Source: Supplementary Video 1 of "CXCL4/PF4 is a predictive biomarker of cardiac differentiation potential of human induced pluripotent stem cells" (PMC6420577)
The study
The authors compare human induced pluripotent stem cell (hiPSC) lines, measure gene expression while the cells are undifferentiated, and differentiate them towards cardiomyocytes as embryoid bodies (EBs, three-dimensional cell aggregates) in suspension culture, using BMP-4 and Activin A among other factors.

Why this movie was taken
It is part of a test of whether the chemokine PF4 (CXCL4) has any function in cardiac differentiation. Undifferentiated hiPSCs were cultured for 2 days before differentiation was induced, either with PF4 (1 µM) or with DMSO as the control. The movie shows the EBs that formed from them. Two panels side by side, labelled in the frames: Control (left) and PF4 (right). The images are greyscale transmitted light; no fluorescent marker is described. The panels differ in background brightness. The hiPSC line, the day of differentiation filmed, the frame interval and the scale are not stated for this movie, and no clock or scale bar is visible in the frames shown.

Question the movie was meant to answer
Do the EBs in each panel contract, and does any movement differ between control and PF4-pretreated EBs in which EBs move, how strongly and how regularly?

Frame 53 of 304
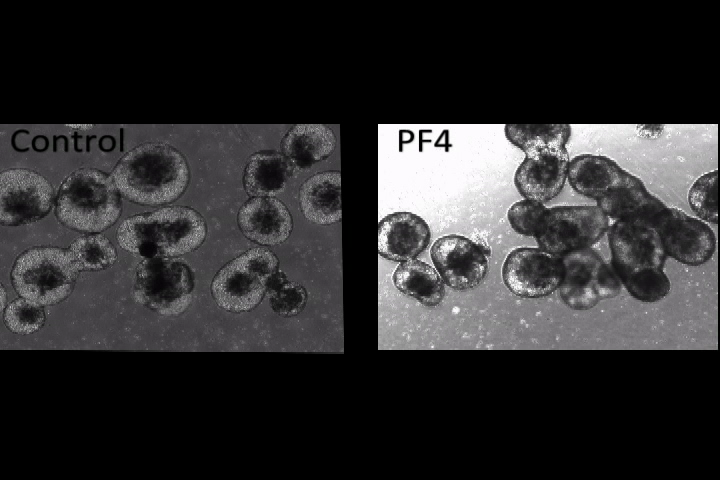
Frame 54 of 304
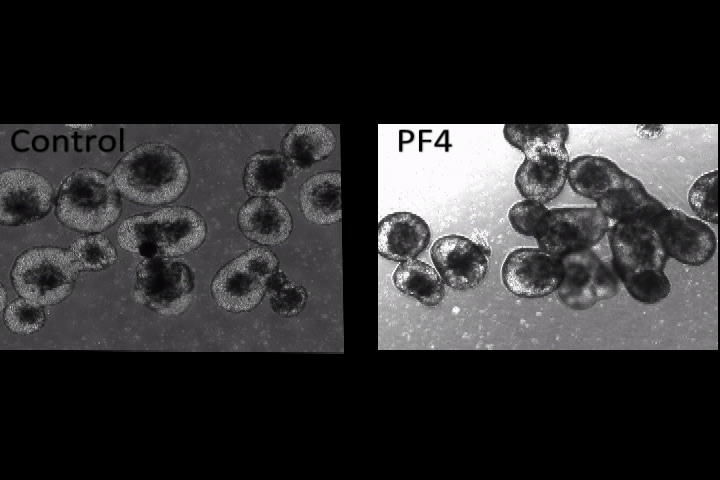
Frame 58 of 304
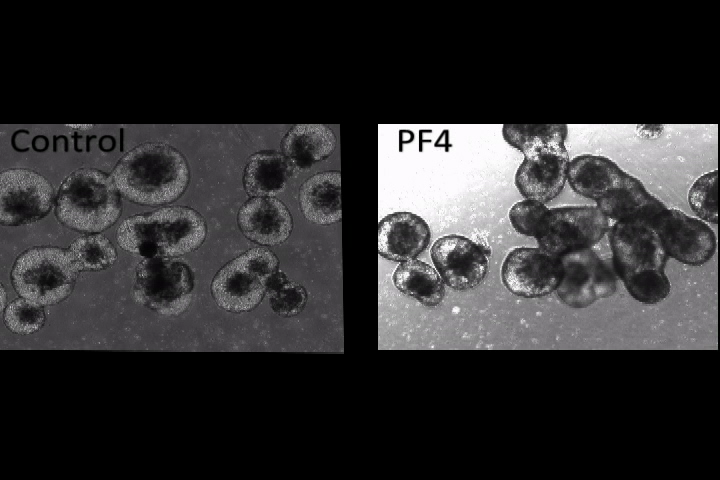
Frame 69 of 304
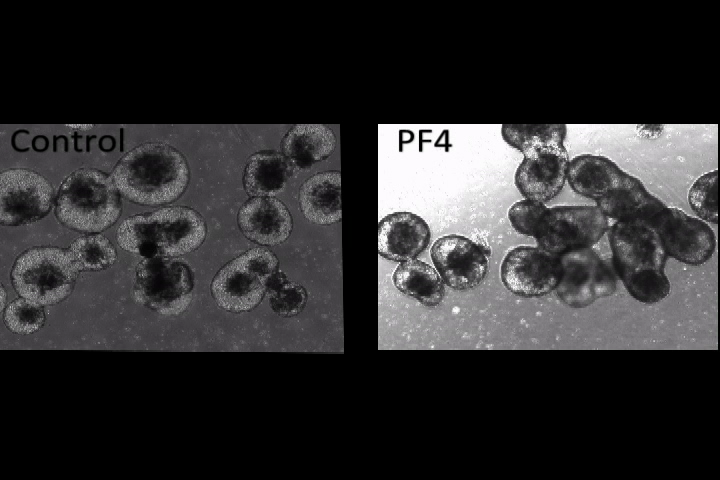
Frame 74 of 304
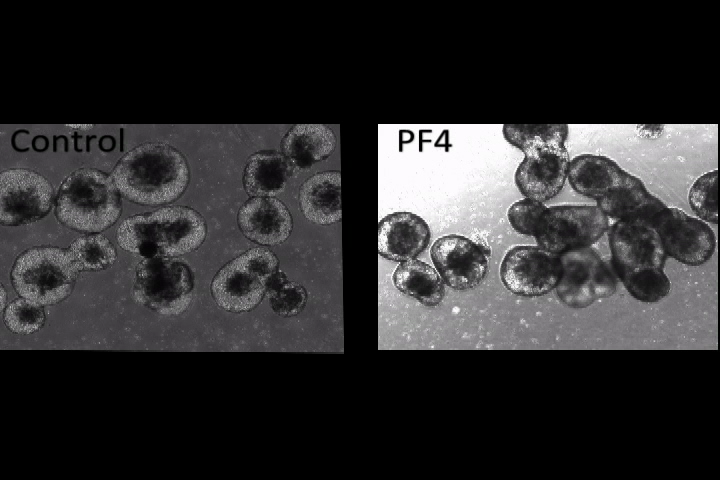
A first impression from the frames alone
Many fused PF4 bodies contract nearly as one, twice, with the same order. Nearly all joined bodies start within two to three frames at about 52-54 and again at 204-206. The central aggregate's upper edge drops from the medium-filled gap and the small attached body is drawn inward both times. The central tissue peaks and relaxes first, the pale body about ten frames later. Displacements reach about 2-5% of body width, more than the 2-3% of control groups. Repetition of one pattern suggests a fixed route of excitation or pull through the contacts. Fused cardiac tissue can be electrically continuous, but the movie cannot tell active from dragged bodies, and only one such cluster exists.

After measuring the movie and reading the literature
Joined heart-cell balls contract together, same pattern twice
Eleven tracked balls in one joined group of lab-grown human heart cells move together in both of the two contractions filmed, with the same sequence of peaks each time, but two joined groups in the untreated panel also start together, so this looks like ordinary coupling of joined heart tissue and not a sign of PF4 treatment.

Heart muscle cells that touch normally join electrically, so joined balls of cardiac tissue are expected to beat as one. What would prove that here, calcium or voltage imaging with a gap-junction blocker, cannot be run on this movie; cause and mechanism stay untested.

The movement is real. I tracked eleven bodies in the one large PF4 cluster. Dish debris stays still, and a nearby PF4 trio does not contract at the first cluster beat and beats alone near frames 131 and 286. In the second beat ten of eleven bodies start at frame 204 and the last at 205; in the first most start at 52 and all by 54, with repeated frames making the timing coarse. Each body repeats its own movement (correlation at least 0.94, own body best in 11 of 11; mean 0.11 between different bodies), and the order of reaching peak is kept (Spearman 0.98). The pale body shrinks most 6-7 frames after the central body peaks and is displaced furthest about 18 frames after it.

Three parts of the finding must be narrowed. The starting order does not repeat reliably (Spearman 0.53, p=0.10), so a fixed route of excitation is not shown; a kept order of peaks could come from fixed shape and stiffness. Only three of eleven bodies move clearly more, for their width, than controls. And the active-or-dragged question is only partly answered. Pale, big right, upper and, weakly, central bodies shrink in all eight tests, but only the pale one exceeds every control, and it is out of focus. Five bodies change sign with mask or beat. Several active bodies is the likelier reading; one strong body pulling and squeezing the others is not excluded.

Nothing here points to PF4. Two of two joined control triples start within 1-2 frames in each of two beats, though one touching control pair did not in one beat. The PF4 trio moves no more than controls, and there is no control cluster of matched size.

The paper reports more strongly beating EBs after PF4 and cites this video; its two figures of this experiment show gene expression, beating proportion and EB size, and word searches found nothing on joined EBs. The nearest work opened, PMC5929561, already shows fused cardiac spheroids acting as an electrical syncytium; PMC8313529 shows mechanical synchrony. What is left is a movement description of one spontaneous cluster over two beats. A possible skipped beat is a weak lead. The finding is real but ordinary.

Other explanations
1. One or two strong bodies, the pale one above all, pull and squeeze the rest: about 24%. For: pale is the only body (1 of 11) shrinking beyond every control; mechanical pull also looks instantaneous at this frame rate. Against: big right and upper bodies shrink too, and central and pale have different time courses. Not excluded.
2. Separately active bodies synchronised by mechanical contact alone: about 5%. For: shown for two cardiac spheroids under compression without direct contact (PMC8313529). Against: bodies here touch directly.
3. Stage shake, focus or splice: under 1% for the PF4 cluster. Debris is still, the trio is still at beat 1, and movement differs by body.
4. PF4 causes the unity or strength: cannot tell, not supported. Control triples start as tightly, the PF4 trio moves no more than controls, there is 1 PF4 cluster and no control cluster of matched size.

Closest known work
PMC5929561 (opened in passages) is nearest: cardiac myocyte spheroids fused in troughs form an electrical syncytium with synchronised action potentials within 7 hours and minimal delay at junctions. Same: joined cardiac spheroids act as one. Differs: voltage dye, paced, linear, engineered. Left over here: only that a spontaneously joined, irregular cluster of hiPSC EBs shows the movement counterpart, with unequal shrinkage among bodies; one cluster, two beats.
PMC8313529 (opened in passages): two hiPSC-cardiomyocyte spheroids synchronise under compression without touching. Same: synchrony, projected area from images. Differs: mechanical cause, two spheroids.
PMC6420577 (source): stronger beating after PF4, no cluster analysis.

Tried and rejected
My first draft read the mask test of a check too favourably: I said the small and 590,175 bodies widen and only four bodies were unstable. Re-run with four masks, controls and a quiet null: five bodies are unstable (top, 590,175, arm, dark, lower-left), widening of the small body is weak, and big right and upper bodies lie within control shrinkage.
Stage or focus artefact: rejected. Common trigger for the whole PF4 field: rejected, the trio beats alone. Start order as a conduction route: not significant. PF4-specific synchrony: not supported, 2 of 2 control triples also start together. Conduction speed: no frame interval.

